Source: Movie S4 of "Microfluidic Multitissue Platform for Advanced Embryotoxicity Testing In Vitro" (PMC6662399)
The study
The authors build a microfluidic hanging-drop chip in which embryoid bodies, formed from mouse embryonic stem cells (line ES-D3), share flowing medium with primary human liver microtissues. The aim is to add liver metabolism to the embryonic stem cell test, whose day-10 readout is a yes/no visual check for contracting cardiomyocytes.

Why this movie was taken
It illustrates that readout for one embryoid body cultured on the chip with liver microtissues and spread out on the gelatin-coated chip surface, at day 10. No drug treatment is stated for it. Left: bright-field view of the tissue, no fluorescent marker. Right: a graph drawn in step with the recording, showing mean grey value in a region of interest chosen by the authors, normalised to its highest value, against time (0 to 30 s). It reports brightness only. Continuous recording for 30 s at 24 fps, 10x objective. The caption gives a scale bar of 200 µm, but none is evident in the frames checked.

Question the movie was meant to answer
Does this tissue show contractile activity at day 10, and if so where and with what timing?

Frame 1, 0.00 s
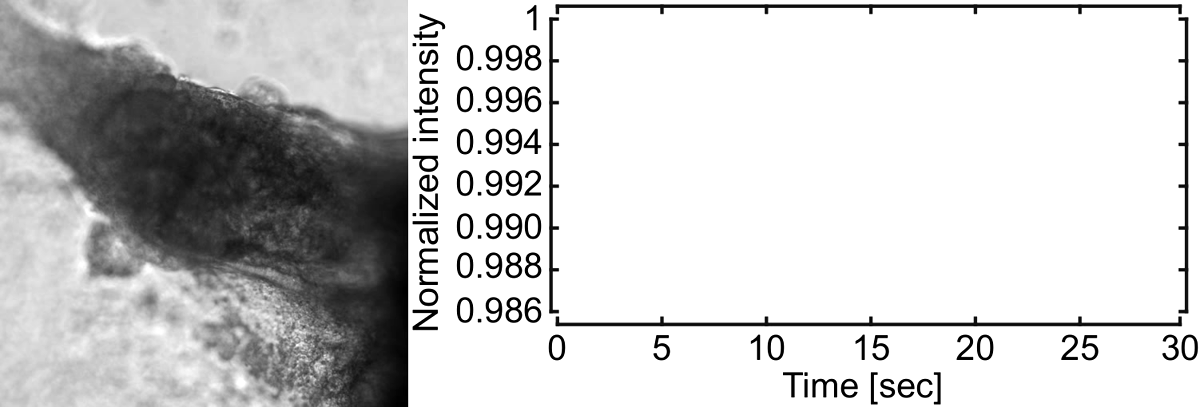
This is a ten-day-old embryoid body, a mixed tissue that mouse embryonic stem cells build as they differentiate toward the three germ layers. In such cultures some mesodermal cells become immature cardiomyocytes, which fire without a nerve supply: pacemaker currents depolarise the membrane, calcium enters and triggers further release from internal stores, and calcium binding to troponin lets myosin pull on actin. Gap junctions pass the depolarisation between neighbours, so a patch can beat together and drag non-muscle cells with it. The assay uses beating as evidence that the whole path from stem cell to working heart muscle succeeded; the liver microtissues share the medium so that compounds can be metabolised before reaching the embryonic cells.

The tissue has formed a thick, dense band, dark because many cell layers absorb and scatter light, with a thinner, granular sheet below it that is probably outgrowth on the gelatin. Small rounded cells or clusters cling to its margins. Without a marker, cardiomyocytes cannot be told from other cells by appearance, and one still frame cannot show whether any are contracting. The trace is still empty; it will follow brightness as tissue moves, not calcium, voltage or force.

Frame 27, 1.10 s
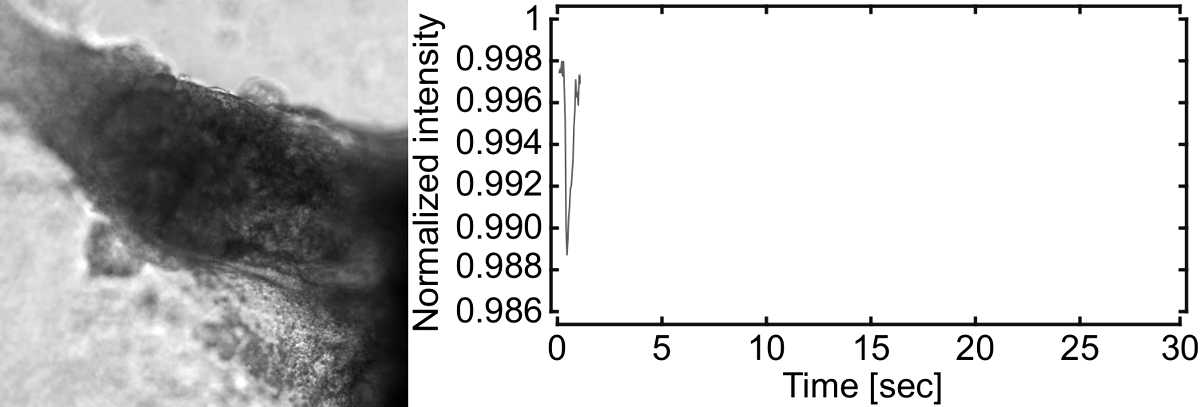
The tissue makes one twitch and relaxes, the first sign that it contains working contractile cells. At 0.25 s only the stretch of upper margin beside its rounded cluster has begun to move, sliding slightly along the edge. By 0.34 s the whole band is moving, and near 0.42 s the upper margin and interior reach their furthest outward position, while the band's narrow end is drawn in toward the middle. By about 0.9 s the tissue is nearly back. The cluster on the opposite margin moves only about a quarter as far and the empty surroundings stay still, which argues against a bump of the whole chip and for force generated within the tissue.

The trace falls by about 0.9% in roughly 0.2 s, then takes about twice as long to recover. This asymmetry fits cardiomyocytes: calcium release switches on cross-bridges quickly, whereas relaxation waits for calcium to be pumped back into stores or out of the cell, helped by elastic recoil. The moving margin may be pulled passively by muscle deeper in the band, so the large movement does not pinpoint the source. One twitch cannot yet establish a rhythm.

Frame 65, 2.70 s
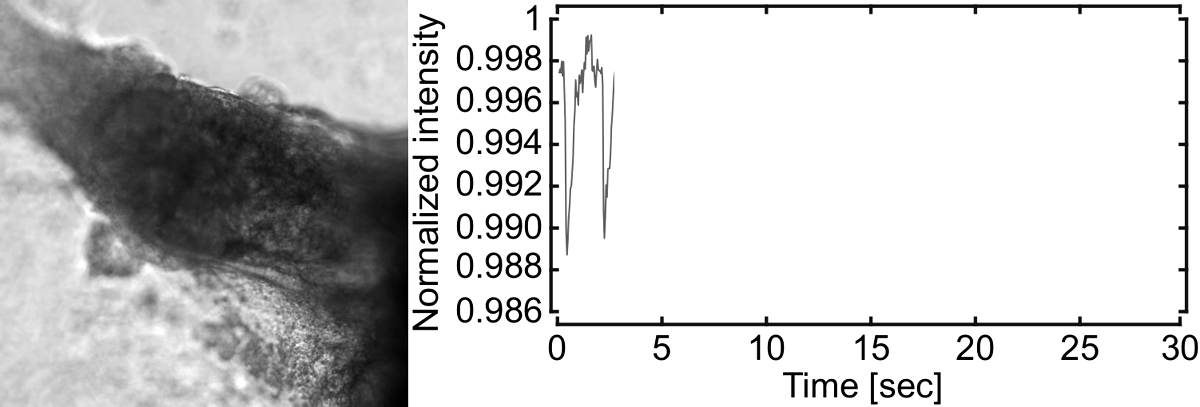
The tissue fires again after a rest, and this beat has two parts, which suggests two contractile groups. From 1.10 to 1.77 s the band lies still. At 1.85 s a short stretch of upper margin beside the cluster slides along the edge, away from the band's narrow end, by roughly a fifth of a full beat's movement, and holds there while the rest barely shifts. Only about 0.3 s later, by 2.19 s, do the interior and whole margin jerk outward as in the first twitch. They are partly back at 2.44 s and at rest by 2.70 s. The margin group may fire first and pass its impulse on slowly through weak junctions, or two pacemaker groups may fire close together; movement alone cannot separate these.

The second dip, about 0.9%, nearly matches the first in depth and in its fast fall and slower recovery. That probably means much the same main group was recruited, with calcium stores refilled in between. The troughs are about 1.8 s apart, equivalent to roughly 33 beats per minute. During the pause, pacemaker cells were probably depolarising slowly toward threshold, which is not visible here. One interval cannot show whether the rhythm is regular.

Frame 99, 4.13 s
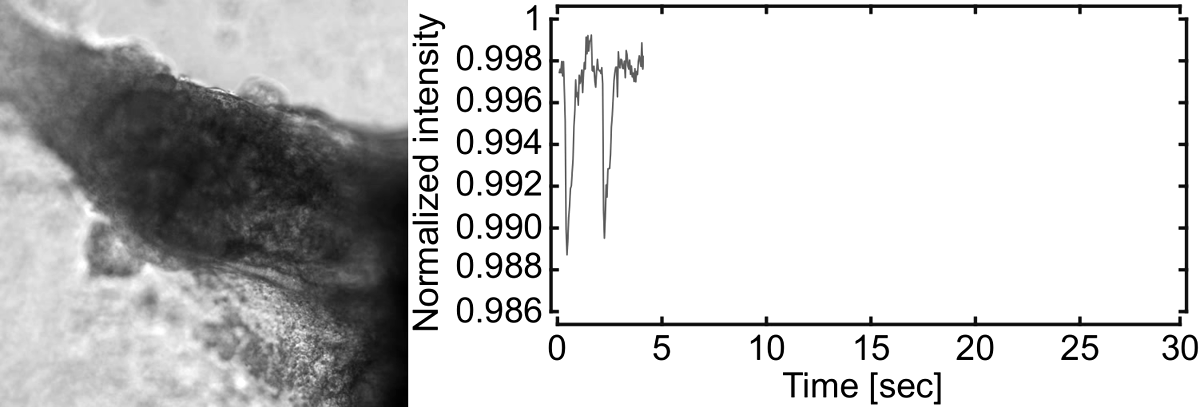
The tissue stays relaxed throughout this interval, and its third beat is now slightly late. The band's upper margin, attached cluster and interior hold their resting positions from 2.70 to 4.13 s. The trace finishes its recovery to about 0.998, close to its level before the second beat, so there is no sign of muscle left partly shortened. Its remaining wobble of about 0.2% comes without visible movement and is no evidence of small contractions.

With troughs 1.8 s apart, a strictly regular rhythm would have put the next one near 4.0 s, yet no fall has begun by 4.13 s. The 33 beats per minute from the first interval is therefore not a fixed rate. Pacemaker cells are probably still drifting toward threshold; immature pacemakers in other embryoid body cultures often vary from beat to beat. Alternatively, they fired but the impulse failed to reach enough muscle to move the band. Brightness cannot separate these possibilities.

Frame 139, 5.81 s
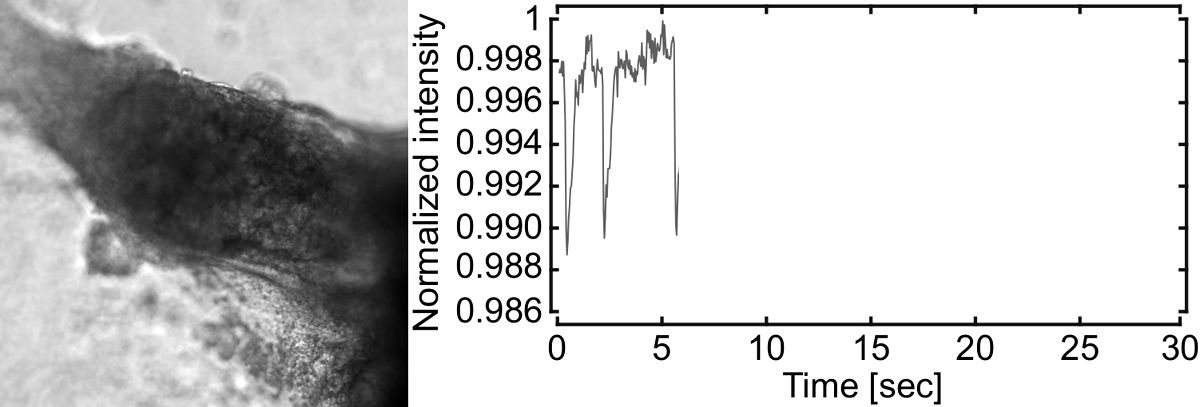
The same tissue beats a third time after a much longer rest. From 4.13 to 5.56 s neither the main band nor the margin stretch beside the cluster twitches. By 5.65 s the interior is distorted and the upper margin displaced again, and by 5.81 s relaxation has begun, with the trace turning upward from a trough near 5.7 s. Unlike the second beat, no margin twitch comes first, so that stretch does not have to lead.

This pause is about 3.5 s trough to trough, close to twice the first interval of just under 1.8 s. That ratio would fit a pacemaker that kept time while one impulse failed to spread. Since both moving regions stayed quiet around 4.0 s, such a block would have to lie before either of them. A slow or irregular pacemaker could give the same gap by chance, and more intervals are needed to choose.

The dip is again about 0.9%, with the same fast fall, so probably much the same cells were recruited. The longer rest brought no clearly larger dip, although brightness does not measure force. Since the second beat the interior has crept a little further back, by about a twentieth of a beat's displacement, which may explain the trace's slight rise.

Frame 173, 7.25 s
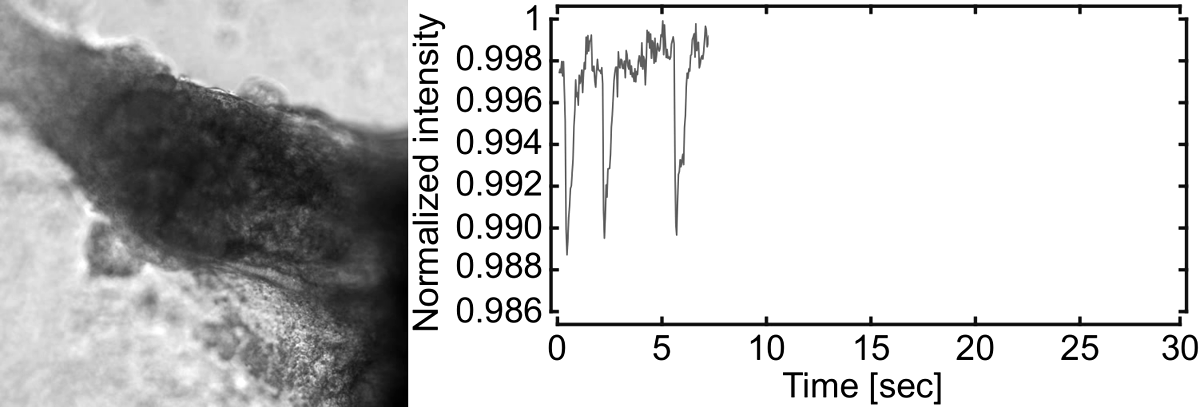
The muscle relaxes from its third beat, but the margin beside the cluster twitches once more on the way back, so two groups are out of step again. The band is returning at 5.81 s; between 5.90 and 6.15 s the margin stretch slides along the edge as it did before the second beat, while the rest keeps relaxing. Here it follows the main beat by about 0.25 s, whereas it earlier led by about 0.3 s. The order of firing is therefore not fixed, which fits two loosely coupled pacemaker groups, or an impulse that can start on either side of a slow junction. All is at rest by 6.24 s and no new contraction follows by 7.25 s. The return itself probably reflects calcium being cleared into stores and out across the membrane, plus elastic recoil.

The trace's recovery hesitates near 0.993 for about 0.2 s before climbing to about 0.999. This shoulder falls at the same time as the late margin twitch, which probably contributes to it, although uneven relaxation of the main muscle may add to it.

About 1.5 s has passed since the trough, still shorter than the first interval, so this pause cannot yet distinguish a dropped impulse from an irregular pacemaker.

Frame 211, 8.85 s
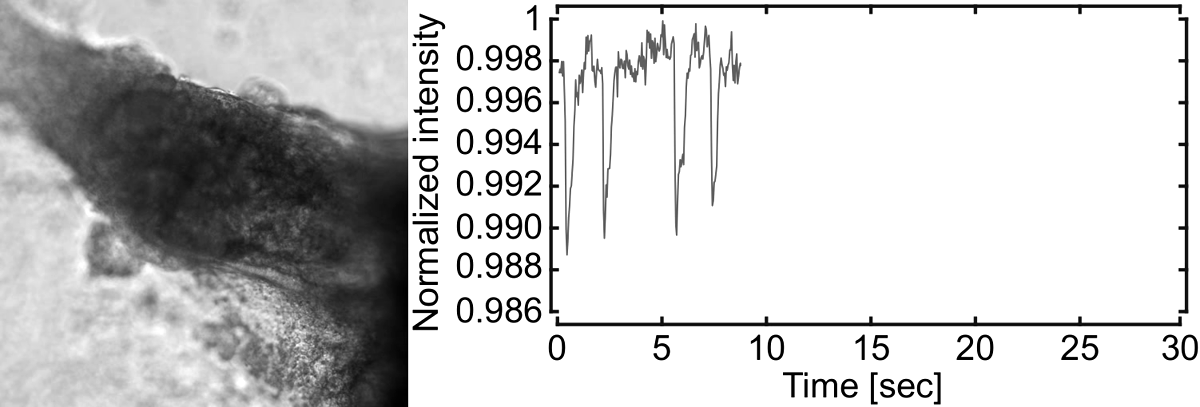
The tissue beats a fourth time at the early 1.8 s interval, which keeps alive the idea of a regular pacemaker with one dropped beat. By 7.42 s the upper margin and its cluster have jerked outward and the interior has distorted as before. From 7.58 to 7.75 s the margin stretch beside the cluster again makes its own small twitch, about 0.2 s after the main onset; by 7.84 s all is at rest, and it stays so until 8.85 s. As in the third beat, the main muscle leads and the margin follows.

The new trough comes about 1.7 to 1.8 s after the last, so the intervals run roughly 1.8, 3.5 and 1.8 s. A pacemaker firing about every 1.8 s, with one impulse blocked near 4.0 s before it reached either region, would produce this series. A skipped pacemaker discharge remains possible, and three intervals are few.

The dip is slightly shallower, about 0.8%, and recovers without the previous long shoulder, perhaps because the margin twitch comes earlier here. Less calcium may have been released after the shorter rest, but brightness cannot show that. If the rhythm holds, the next trough should come near 9.2 s.

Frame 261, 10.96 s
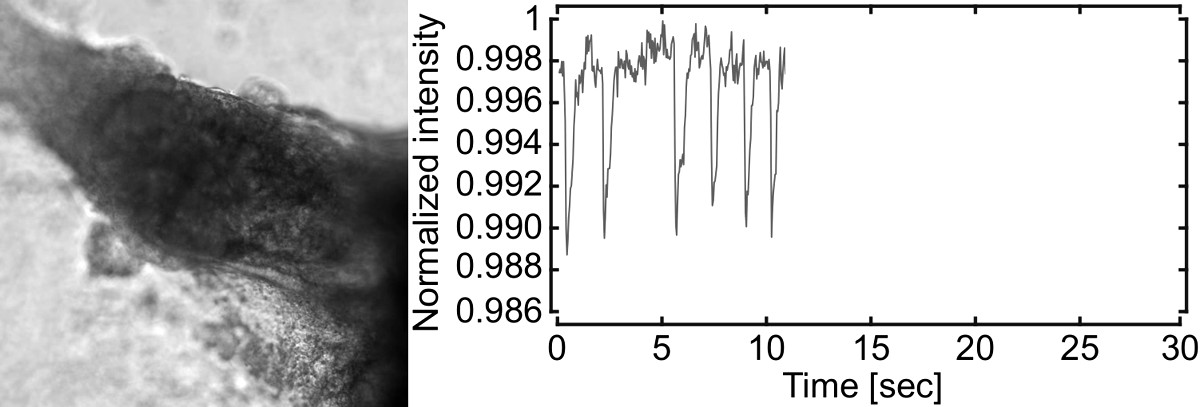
The tissue beats twice more and its rhythm quickens, and the margin group moves from following the main beat to leading it. In the fifth beat, near 9.0 s, the margin stretch beside the cluster twitches at 9.19 to 9.27 s, after the main onset. In the sixth, near 10.3 s, it moves first, at 10.11 s, and the whole band follows by 10.28 s. Since the long pause, intervals have run roughly 1.7, 1.6 and 1.2 s, the last equivalent to about 49 beats per minute. This weakens my earlier case for a regular 1.8 s pacemaker with one dropped impulse; a pacemaker of variable rate could explain the whole series.

Pacemaker cells may be reaching threshold sooner, or the margin group may have fired early and triggered the rest; the reversed order makes the second idea plausible without proving it. The same margin and cluster are part-way back at 10.41 s and settled by 10.62 s, so much the same main muscle probably responds.

Both dips are about 0.8%, so the shortest rest brought no shallower dip. That gives no support to my suggestion that shorter rests reduce calcium release.

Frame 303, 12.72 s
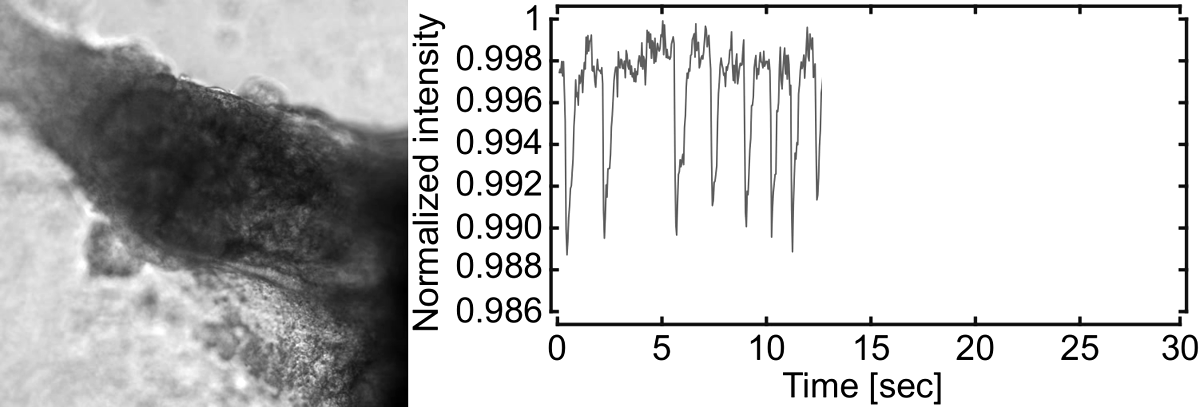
The tissue beats twice more and keeps its faster pace, with the margin group leading both times. The stretch beside the cluster slides at 11.04 s, about 0.25 s before the whole band jerks at 11.29 s, and again at 12.22 s, about 0.25 s before the band at 12.47 s. The troughs make the latest intervals about 1.2, 1.0 and 1.2 s, or roughly 50 to 60 beats per minute. Either the pacemaker cells reach threshold sooner than at the start, or the margin group is now firing early and driving the rest.

The main beats still displace the same interior and upper margin, so much the same muscle is probably recruited. Contractions are also briefer at this pace: the band is back at rest about 0.3 s after peak, against almost 0.6 s after the long pause, so it relaxes fully between beats. Shorter action potentials or quicker calcium removal at faster rates could do this; neither is recorded.

The seventh dip, about 0.9%, follows the shortest rest, while the eighth is the weakest so far, near 0.7%, with displacement about a fifth smaller, after a longer rest. This is further evidence against my idea that short rests weaken the next beat.

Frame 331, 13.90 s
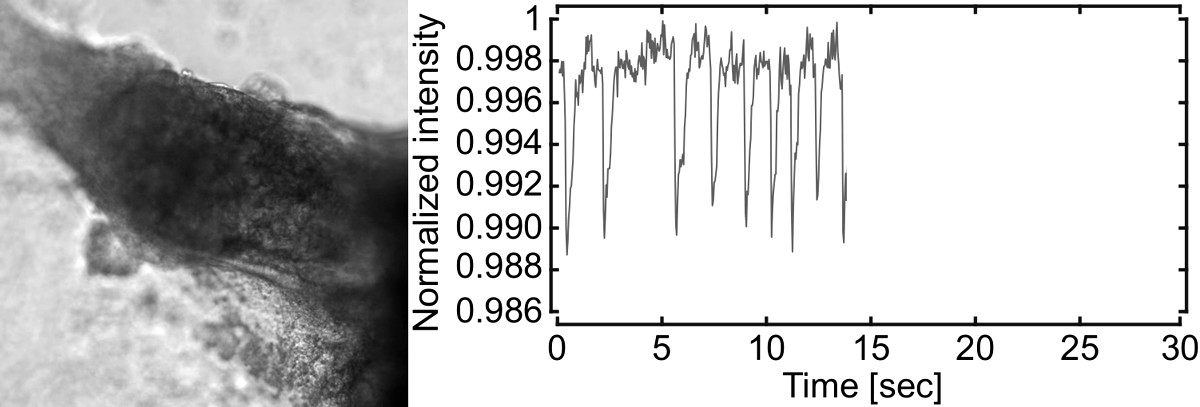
The tissue beats a ninth time and holds roughly its quicker pace, so the pacemaker cells have now kept it for four intervals. The trough comes near 13.75 s, about 1.3 s after the eighth; the last four intervals therefore run roughly 1.2, 1.0, 1.2 and 1.3 s. This still varies from beat to beat, as immature pacemakers often do without nerves to steady them, and the slight lengthening is too small to call slowing.

The band lies relaxed from 12.94 s until 13.57 s, when the margin stretch beside the cluster again twitches first, for the fourth beat in a row. It is still pulled along the edge at 13.69 s, as the trace begins to fall; by 13.74 s the whole margin and interior are displaced, and by 13.90 s relaxation is under way. The lead is about 0.2 s, long for one well-coupled patch, so the link between the two groups is probably weak.

The dip returns to about 0.9% after the shallower eighth, so that beat did not begin a steady weakening. The trace's small climb earlier in the rest has no visible movement with it.

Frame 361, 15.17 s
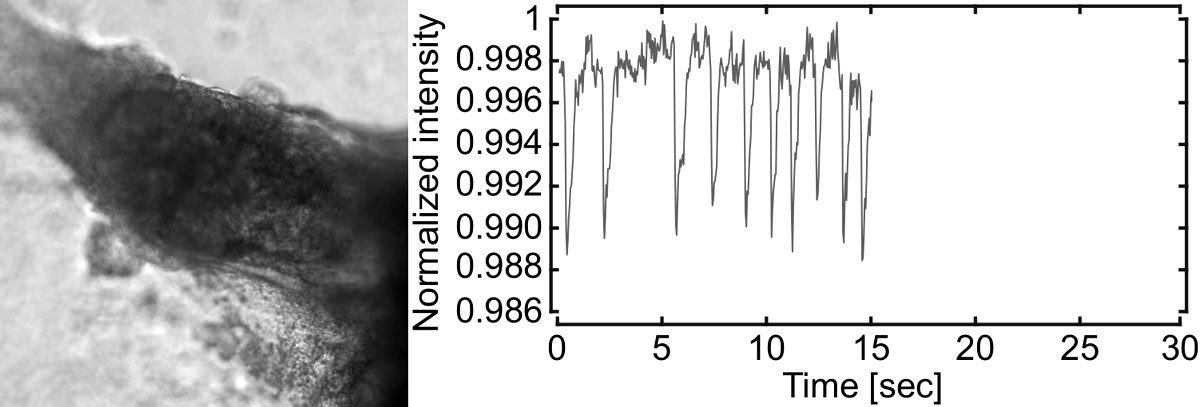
The tissue beats a tenth time after its shortest rest yet, so the pacemaker cells are still varying their rate. The new trough comes near 14.65 s, about 0.9 s after the ninth and equivalent to roughly 65 beats per minute. After relaxing from the ninth beat, the band and the margin stretch beside the cluster both rest until 14.54 s. At 14.66 s the whole band is displaced with no earlier margin twitch; the margin stretch makes its own small twitch afterward, at 14.83 to 14.92 s, and all is nearly back by 15.0 s. After leading four beats, the margin group follows again, so it is not what makes this the earliest beat.

The trough is the lowest so far, but it starts from a plateau near 0.997, compared with about 0.999 before the ninth beat. The dip itself is therefore about 0.9%, as before. The lower plateau could mean the muscle had slightly less time to lengthen, but similar levels followed earlier, longer rests.

Short hesitations part-way through recovery now appear in several beats, including the ninth, where the margin had already fired. A late margin twitch therefore cannot explain them all; uneven relaxation or sliding texture probably accounts for the brief ones.

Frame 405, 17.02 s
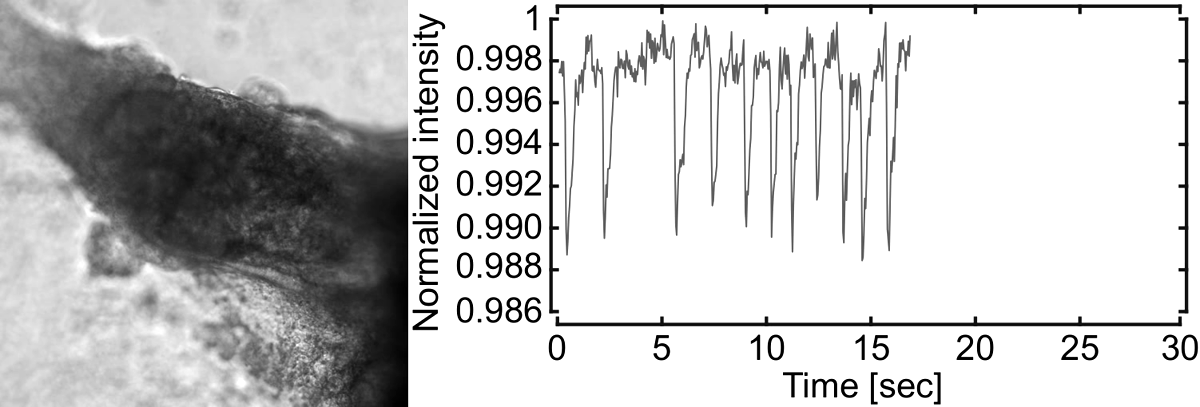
The tissue beats an eleventh time and then rests, so its shortest interval did not start a further acceleration. The new trough comes near 15.85 s, about 1.2 s after the tenth and equivalent to roughly 50 beats per minute. Since the rhythm quickened, intervals have ranged from about 0.9 to 1.3 s without a clear trend, which probably reflects variation in when pacemaker cells reach threshold.

The upper margin and interior are displaced at 15.80 s, while the trace is still falling. They are returning by 16.10 s and close to rest by 16.39 s, so much the same muscle probably answers.

The trace climbs back above 0.998 both before and after this beat. The lower plateau before the tenth was therefore temporary, with no sign of shortening building up at this pace. This dip looks larger, about 1.1%, but it starts from a brief brightness peak, so I would not infer greater force. The recovery is again stepped, as in the previous beats.

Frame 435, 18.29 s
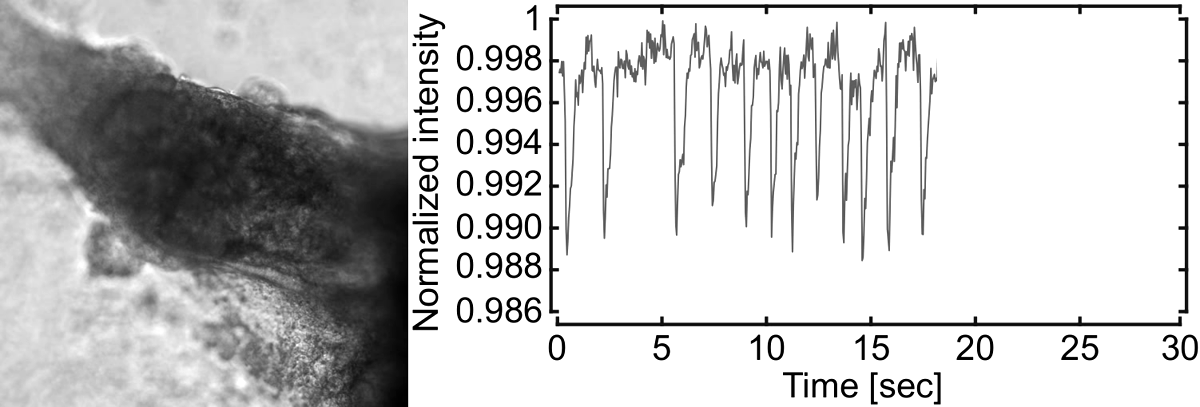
The tissue beats a twelfth time after its longest rest since the rhythm quickened, so the faster pace has not become a fixed rate. The new trough comes near 17.5 s, about 1.7 s after the eleventh and equivalent to roughly 36 beats per minute, close to several of the early intervals. The preceding six averaged about 1.1 s, so a single dropped impulse would have predicted a gap nearer 2.3 s. A slower drift to threshold in the pacemaker cells, or control passing between competing groups, fits better.

The band rests until 17.28 s, when the margin stretch beside the cluster twitches on its own and holds through 17.44 s. The whole margin and interior follow by 17.53 s, peak near 17.6 s, are part-way back at 17.87 s and settled by about 18.0 s. The margin group thus leads again, this time after a long rest, so leading is not tied to a fast pace.

The dip, about 0.9%, is ordinary despite the longer rest. Its recovery shows no clear step, so stepped relaxation is not a constant feature of this tissue.

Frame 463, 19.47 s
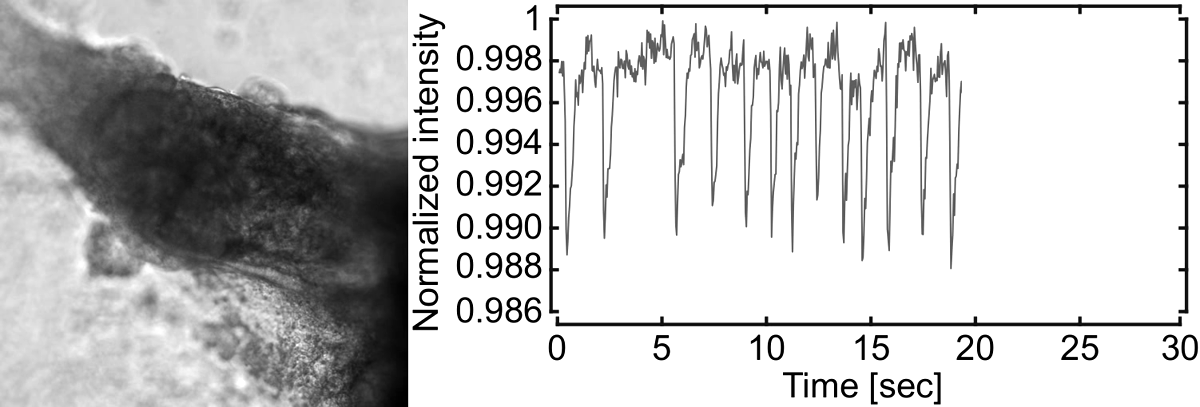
The tissue beats a thirteenth time after a rest shorter than the last, so the preceding 1.7 s gap was not the start of a steady slowing. The new trough comes near 18.9 s, about 1.4 s after the twelfth and equivalent to roughly 43 beats per minute. The pacemaker cells are probably still varying in how soon they reach threshold, although competing groups could do the same.

The whole band is displaced at 18.96 s, and the margin stretch beside the cluster adds its own twitch at 19.13 to 19.30 s as the rest relaxes; all is almost at rest by 19.47 s. The main muscle leads and the margin follows, the reverse of the twelfth beat. At 18.88 s, with the trace most of the way down, no part of the visible tissue has moved, so the graph runs slightly ahead of the video here and this is not a conduction delay.

This trough is the lowest yet, but the dip, about 1.0%, is only slightly larger than usual and does not establish stronger contraction.

